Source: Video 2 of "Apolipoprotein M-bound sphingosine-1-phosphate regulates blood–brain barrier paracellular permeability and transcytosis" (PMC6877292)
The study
The authors use two-photon microscopy through an acute craniotomy over the somatosensory cortex of anaesthetised adult female mice. They compare wild-type mice, mice lacking apoM, and apoM-deficient mice given an S1P receptor 1 agonist, to test how this signalling affects the barrier.

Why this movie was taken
It is the wild-type control, untreated. Three panels, left to right, show fluorescent tracers of decreasing size: FITC-dextran (FITC-dx, 10 kDa), Alexa Fluor 488 (0.643 kDa) and sodium fluorescein (NaFluo, 0.365 kDa). They were injected into the blood of the same animal one after another, 30 min apart, each 1 min before its first recorded plane. Colour is not raw signal but fluorescence relative to baseline (the first projected stack), from 1 (black) through red and yellow to 5 (white). Each frame is a maximum projection of a Z-stack about 114 µm deep (5 µm steps) containing pial and penetrating vessels and capillaries; one stack per min, clock 0 to 30 min. Scale bar 100 µm.

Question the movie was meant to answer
Does fluorescence in the brain tissue change over 30 min after each tracer is injected, and does this depend on the tracer?

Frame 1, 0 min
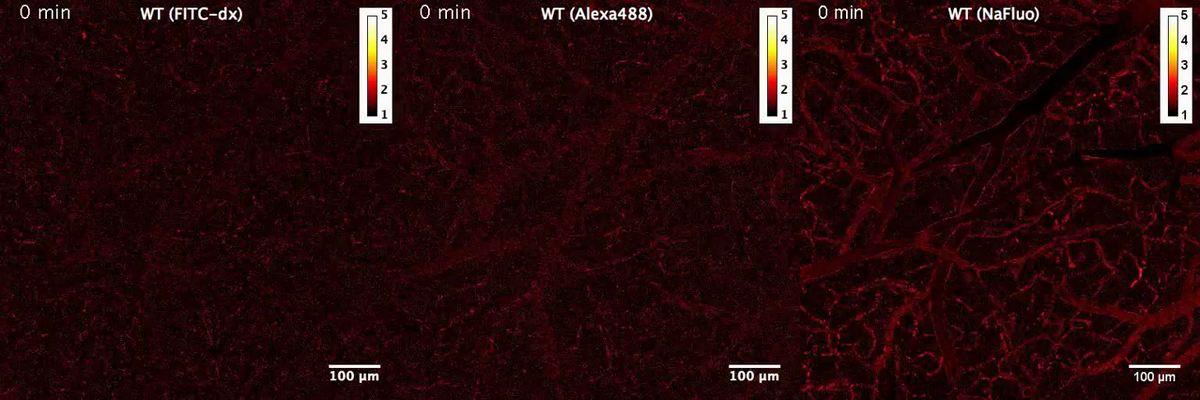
The mouse cortex is fed by pial vessels that send penetrating branches into a capillary mesh, lined by endothelial cells that form the blood-brain barrier. From other work, tight junctions dominated by claudin-5 seal these cells together (PMC9010415) and vesicle traffic across them is low. ApoM carries S1P in plasma to endothelial S1P receptor 1, whose activity keeps paracellular permeability low and restrains vesicle uptake (PMC13661524). This untreated wild type has that signalling intact, and three polar tracers of decreasing size test how finely its barrier sieves. A leak should raise fluorescence between vessels, and a selective paracellular leak should favour the smallest tracers.

At time zero, the parenchyma sits near baseline for all three, with no clear pool of escaped tracer. FITC-dextran shows almost no structure and Alexa 488 only faint vessels, while NaFluo outlines capillaries and many larger vessels modestly above baseline. That pattern follows the vessel tree, so it probably reflects tracer in the lumen rather than leakage. A first stack divided by itself would show no vessels, so the displayed baseline probably also draws on later, dimmer blood. One large pial vessel and a smaller branch stay at or below baseline, possibly through detector saturation. Because the scale is relative, a dark lumen does not mean empty blood, and panel brightness does not compare concentrations.

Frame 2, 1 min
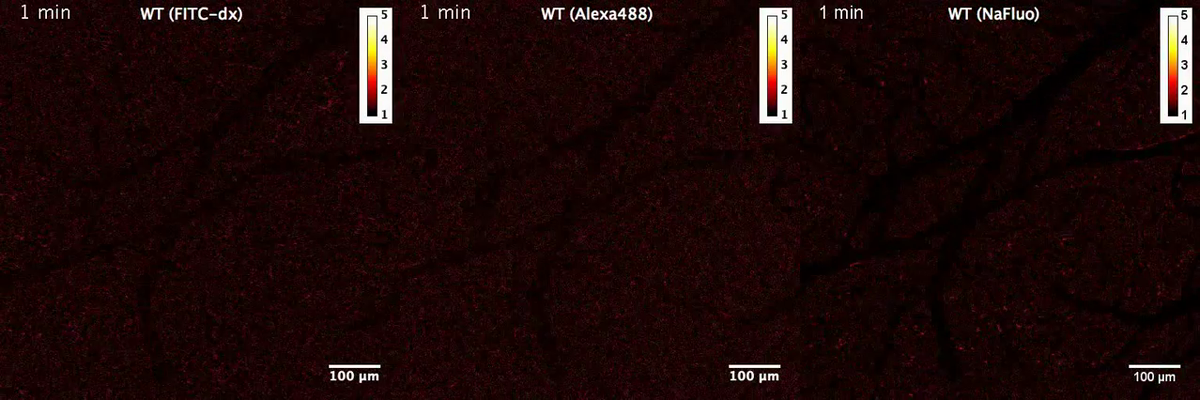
The tracers are probably already leaving the plasma, while the barrier shows no detectable leak. The NaFluo signal that traced capillaries and larger vessels a minute ago has nearly gone, and the main pial vessels and their branches now sit at or below baseline. Tracer that had crossed the endothelium should linger around the vessels as plasma levels fell, so this rapid loss supports the earlier reading that most of that signal was in the lumen, probably a brief peak of the bolus.

The same vessels are now darker than the tissue, more faintly, in the Alexa 488 and FITC-dextran panels. From other work, small polar dyes spread into peripheral tissues and are filtered by the kidney. NaFluo's stronger contrast fits faster loss, though starting levels could also contribute. The spread of dark lumens favours falling plasma tracer over saturation alone. Between vessels, all three tracers show only fine speckle near baseline, without perivascular halos.

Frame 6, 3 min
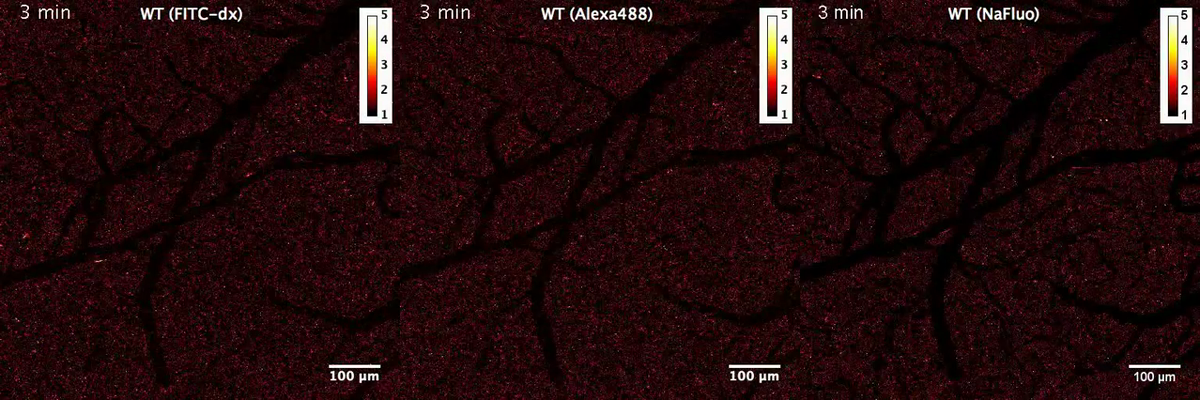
Plasma is losing all three tracers, and the endothelium still shows no detectable leak. The pial vessels darken further below baseline at 2 min while the tissue hardly changes, so the contrast comes from the blood side. By 3 min, side branches and finer vessels also stand out as dark, most extensively for NaFluo. FITC-dextran and Alexa 488 darken the same pial trunks and branches at nearly the same pace, both behind NaFluo. From other work, molecules below about 60 kDa pass the kidney filter (PMC13410728), so a 10 kDa dextran can leave plasma too; size alone therefore does not order these declines, and the floor of the scale at 1 hides how far each has fallen.

The speckle between vessels brightens abruptly at 3 min, to a similar degree for all three tracers. They were injected and recorded 30 min apart, so a step at the same minute in each is not tracer entering the tissue. It probably comes from how the ratio or the video was made; if the first stacks contribute to the baseline, their noise would be partly cancelled until now.

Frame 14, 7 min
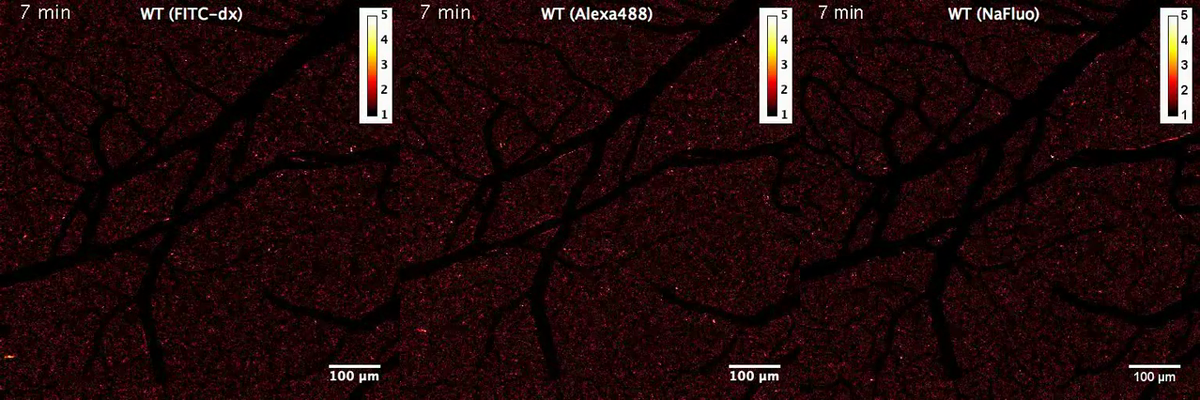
Plasma keeps losing tracer while the capillary endothelium still holds back all three, with no sustained rise in the tissue. Side branches and finer vessels that were barely visible with FITC-dextran at 3 min fall below baseline by 5 to 7 min, until its dark tree approaches that of NaFluo. Alexa 488, fifteen times smaller, darkens these branches on the same course, so the lag behind NaFluo is not peculiar to the large dextran; dose, starting level and distribution into peripheral tissues probably matter as well as size. NaFluo changes less because its vessels, capillaries included, already sit close to the floor of the scale.

The speckle that appeared at 3 min has not built up over four minutes and remains similar across tracers, so it is not a size-selective leak.

A few bright spots and short streaks do sit along pial vessels. Some come and go within a minute or two, while those beside one FITC-dextran branch persist. They stay narrow and do not spread, so they are probably slight vessel shifts relative to baseline or local uptake by perivascular cells.

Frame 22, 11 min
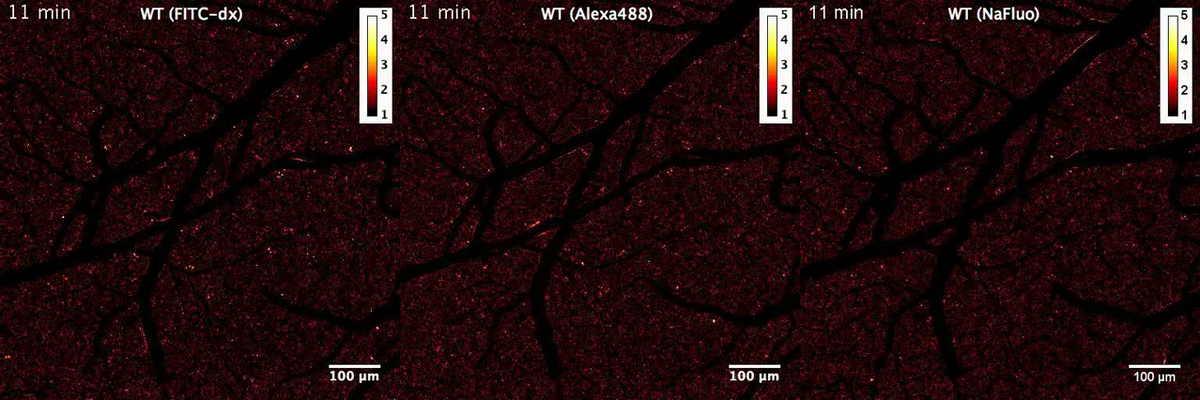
The endothelium keeps holding all three tracers out of the tissue, and little changes over these four minutes. The pial trunks and side branches are now about equally dark for every tracer, while the finest capillaries remain clearest with NaFluo. Plasma levels may still be falling, but most lumens already sit at the floor of the scale and cannot show it. Small dyes probably diffuse across the short gaps between capillaries within minutes, so a leak could appear as a diffuse rise rather than a halo. Between vessels the signal is nearly flat for all three, although noise in a maximum projection could hide a slight rise.

Narrow streaks lie along vessel edges: one persists on a FITC-dextran branch, one strengthens beside the Alexa 488 vessel crossing, and one appears beside the main NaFluo vessel at 11 min. They occur with all three tracers, which fits small changes in vessel position or calibre better than escape through size-selective junctions. Small bright spots near pial vessels also become more numerous, most with FITC-dextran, and stay in place, so some perivascular cells may be starting to retain tracer.

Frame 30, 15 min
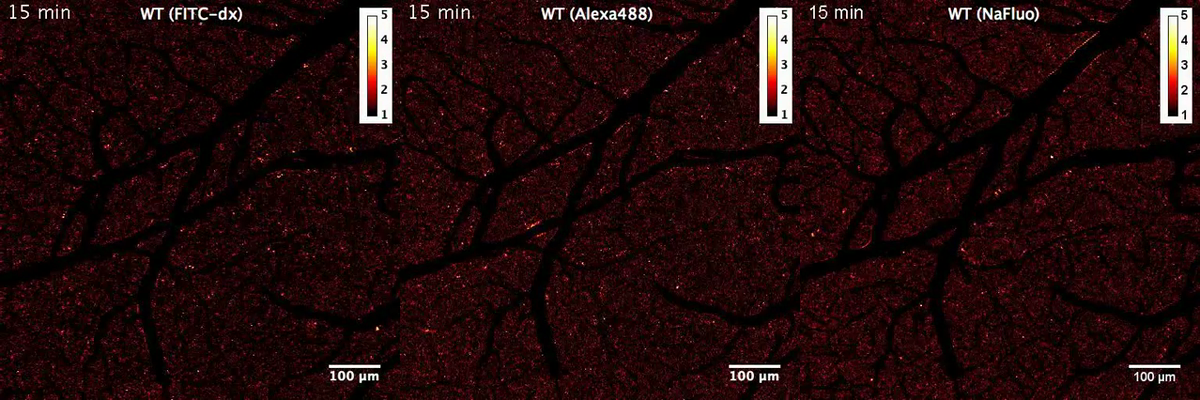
The wild-type endothelium still blocks any large leak halfway through the recording, but the two small dyes show the first sign of a slow rise in the tissue. From 11 to 15 min the signal between vessels climbs step by step with NaFluo and somewhat less with Alexa 488, while FITC-dextran stays flat. The rise is slight and close to the speckle, so trace entry through junctions is possible but must keep building to be convincing. The lumens of pial vessels and branches stay at the floor of the scale, which hides further clearance from plasma.

The streak beside the main NaFluo vessel persists from 11 to 15 min and brightens on both edges from about 13 min; the streaks near the Alexa 488 crossing also flank their vessel on both sides. A sideways shift would brighten one edge, so slight dilation since baseline, putting bright plasma where the wall or tissue had been, is the better explanation, although retention around the vessel would look similar. The FITC-dextran streak dims by 15 min. None of these streaks spreads into the cortex.

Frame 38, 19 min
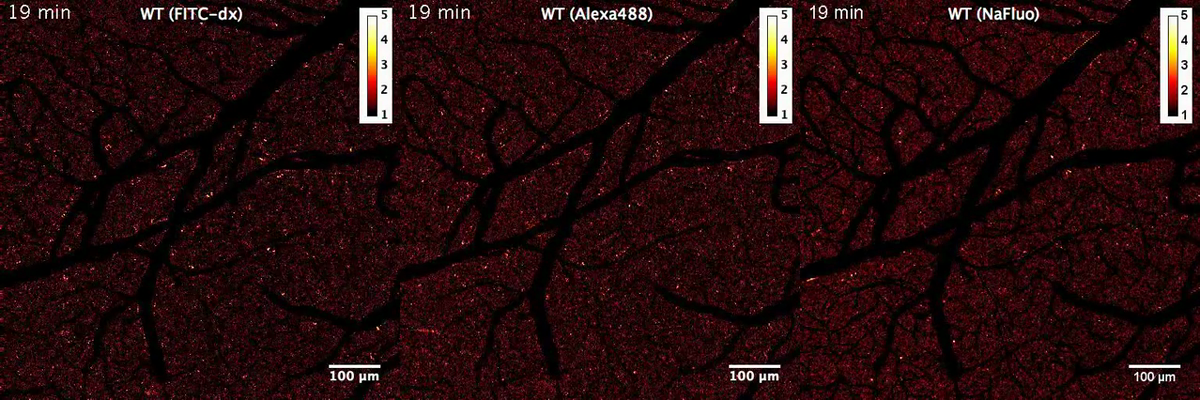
The endothelium still blocks any large escape of tracer while the slow rise of the two small dyes continues. From 15 to 19 min the tissue signal climbs further with NaFluo and, by a similar amount, with Alexa 488. A mesh of fine capillaries now stands out dark, more completely with NaFluo. Its capillaries have been at the floor of the scale since about 5 min and are not getting darker, so the mesh emerges because the tissue around them brightens, and a trace of dye crossing junctions at many capillaries and spreading between them is the likely source.

FITC-dextran complicates this reading. Its tissue signal, flat until about 16 min, rises at 18 and 19 min by about as much. Junctions that pass a 10 kDa dextran so abruptly would be surprising, so a change in focus or noise is more probable, and some of the small dyes' increase at this time could share that cause. Size selectivity is therefore not yet established in the tissue.

The Alexa 488 streak fades while the NaFluo streak stays narrow, so neither acts as a spreading leak source.

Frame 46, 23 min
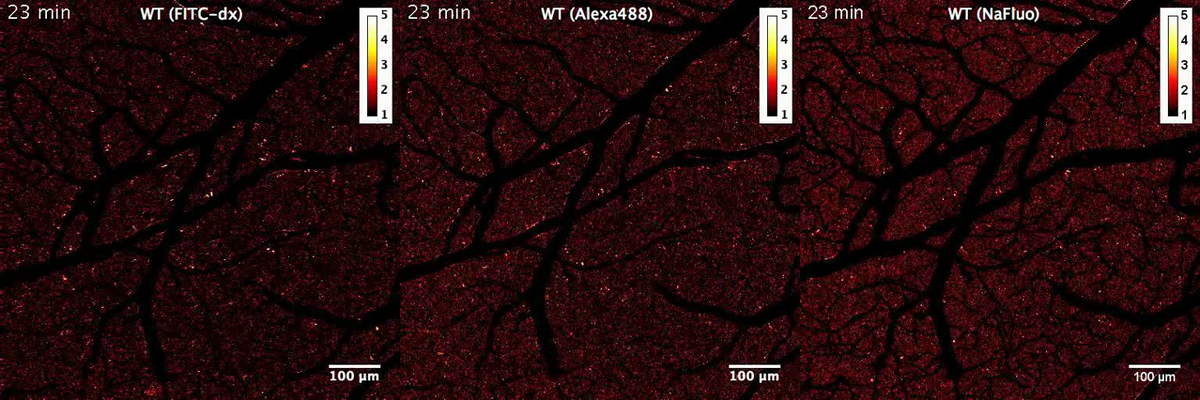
The wild-type barrier still prevents large escape of any tracer, and only now does NaFluo separate clearly from the others. From 19 to 23 min its signal between vessels keeps rising at every stack, while Alexa 488 holds the level it reached at 19 min and FITC-dextran falls back toward its earlier level. FITC-dextran's brief rise at 19 min was therefore not accumulation. The NaFluo capillary mesh becomes more complete although the capillaries themselves do not darken, so the contrast comes from the tissue, and this steady climb favours slow entry of the smallest dye over noise.

NaFluo probably crosses many capillaries at a low rate and spreads between them, since the rise is even across the field and no vessel acts as a focal source. From other work, healthy rat cerebral microvessels pass NaFluo at about 2 × 10⁻⁶ cm/s, over ten times faster than a 70 kDa dextran (PMC11941619). Dye reaching the cortex through cerebrospinal fluid, or a dimmer NaFluo baseline that magnifies small changes, could also contribute. Bright spots beside pial vessels stay small and in place.

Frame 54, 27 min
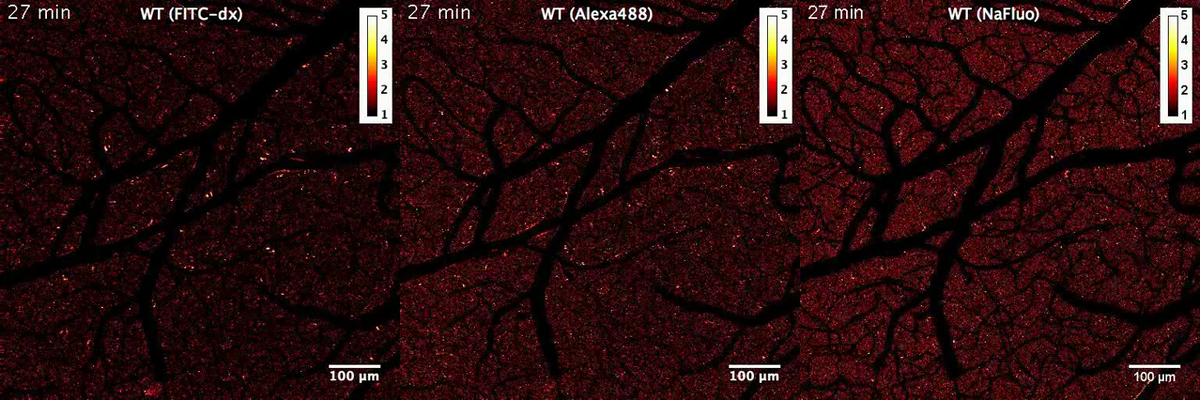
The wild-type barrier continues to limit all three tracers, but NaFluo keeps building up in the tissue without levelling off. From 23 to 27 min its signal between vessels rises about as fast as over the previous four minutes. Alexa 488 creeps up by about a third as much, and FITC-dextran drifts slightly down. This order follows size and fits slow, distributed entry of the small dyes across many capillaries, with plasma still holding enough NaFluo to feed it, though a lower NaFluo baseline remains an alternative.

The NaFluo capillaries stay sharply dark, which is not itself evidence of entry: they reached the floor of the scale early as plasma cleared, and only the brighter tissue now sets them off.

The edge streaks remain local. The Alexa 488 streak near the vessel crossing strengthens around 25 to 26 min and then weakens, which fits a reversible change in vessel calibre. The thin streak beside the main NaFluo vessel never disappears, mostly along one edge. Neither spreads into the cortex, so neither behaves like a leak source.

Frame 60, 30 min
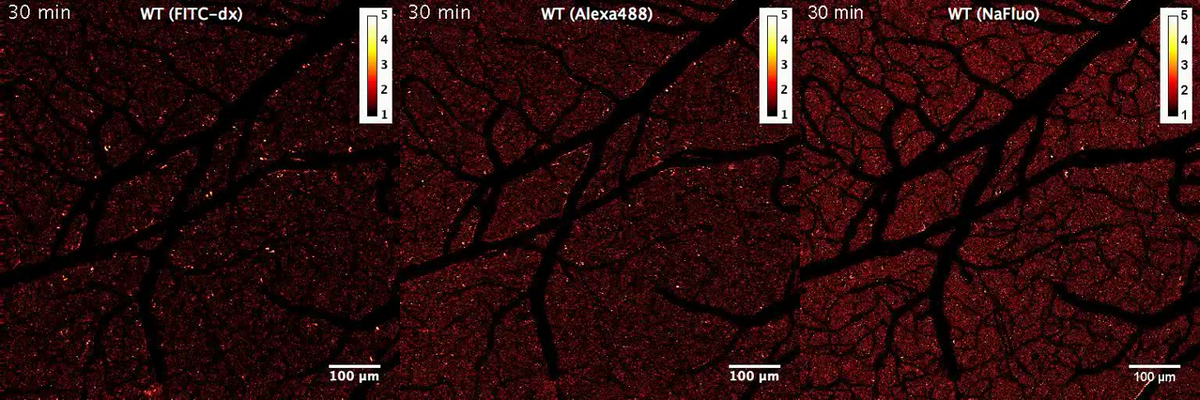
The wild-type barrier ends the half hour still excluding most tracer, with a modest, distributed tissue rise that is largest for the smallest dye. NaFluo keeps rising from 27 to 29 min and pauses at 30 min, low on the scale and even across the cortex. Alexa 488 is now flat, having gained about a third as much as NaFluo since the first ten minutes, and FITC-dextran has gained almost nothing. The bright spots beside pial branches stay in place. The thin streak along the main NaFluo vessel remains but stands out less against brighter tissue, so neither behaves like a spreading leak.

This graded pattern fits intact junctions that let a trace of the 0.365 kDa dye, and less of the 0.643 kDa dye, through many capillaries. Size is not the only possible cause. NaFluo's baseline may differ, fluorescein can also be carried back into vessels by organic anion transporters (PMC11513102), and if the injections followed the panel order, its cortex had spent longest under anaesthesia and craniotomy. One animal cannot separate these, nor show what apoM contributes without the mutant comparison.

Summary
Endothelial cells lining the cortical vessels form the blood-brain barrier; from other work, tight junctions and low vesicle traffic keep polar tracers in the blood. In this wild type, plasma lost tracer much faster than tissue gained it. At 0 min NaFluo outlined capillaries and larger vessels above baseline, probably near the bolus peak; by 1 min the main lumens had fallen below baseline. FITC-dextran and Alexa 488 darkened the vessel tree together, both more slowly than NaFluo, so clearance did not simply follow size. The speckle that appeared at 3 min was shared by all three recordings and is not tracer entry. Between vessels, NaFluo and Alexa 488 began to rise at about 11 to 12 min. They stayed similar until about 19 min; then Alexa 488 slowed and levelled while NaFluo kept climbing almost to the end. FITC-dextran showed only a transient rise around 19 min. The rise was even across the field, which probably reflects trace entry across many capillaries. No large leak appeared.

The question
Largely answered for this animal. Over the last 20 min the tissue signal rises most with NaFluo (about 0.2 on the displayed scale), about a third as much with Alexa 488 (0.06), and hardly with FITC-dextran (0.01). The floor of the scale at 1 makes these estimates, not true concentrations. Comparing 11 min with 23 and 30 min shows the difference best: NaFluo tissue brightens around capillaries that were already dark. The dependence on tracer fits permeability limited by size, but chemistry, baseline and possibly injection order differ too. In the study's companion movies, NaFluo rises by about 0.15 in another wild-type recording, 0.9 and 1.5 in two apoM-deficient recordings, and under 0.1 in two agonist-treated ones. Thus the rise here is small, and apoM signalling probably keeps it so. Alexa 488 rises by about 0.07 in the mutant recording, little different from here. These are single recordings, without measured plasma curves to give permeability.

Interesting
1. The small dyes' tissue rise becomes visible only at about 11 to 12 min, although entry should be fastest early, when plasma tracer peaks. In the apoM-deficient NaFluo movies it shows by about 5 min. Falling out-of-focus vessel light and the floor of the scale may mask early entry here; delayed arrival through cerebrospinal fluid is an alternative. Confidence in the delay is moderate, in its cause low. Test: fit single-plane tissue and plasma curves, randomise tracer order, and track cisternal dye.

2. Small bright spots near pial vessels brighten during each recording, and many lie at the same sites with all three tracers (nearly half of the Alexa 488 and NaFluo spots coincide with FITC-dextran spots, against about 3% by chance). Fixed cells, perhaps perivascular macrophages, may take up each dye in turn, although small sites with a dim baseline could mimic this. Confidence in the shared sites is high, in uptake low. Test: image a macrophage reporter, or deplete these cells.

3. Narrow streaks appear on both edges of some pial vessels, with Alexa 488 (strongest near 12 to 15 min and again near 26 min) and NaFluo (both edges near 13 to 17 min). Two-sided streaks suggest vessel dilation rather than a sideways shift, though perivascular retention would also be symmetric. Confidence is moderate. Test: measure diameter with a non-permeant plasma dye in a second channel.

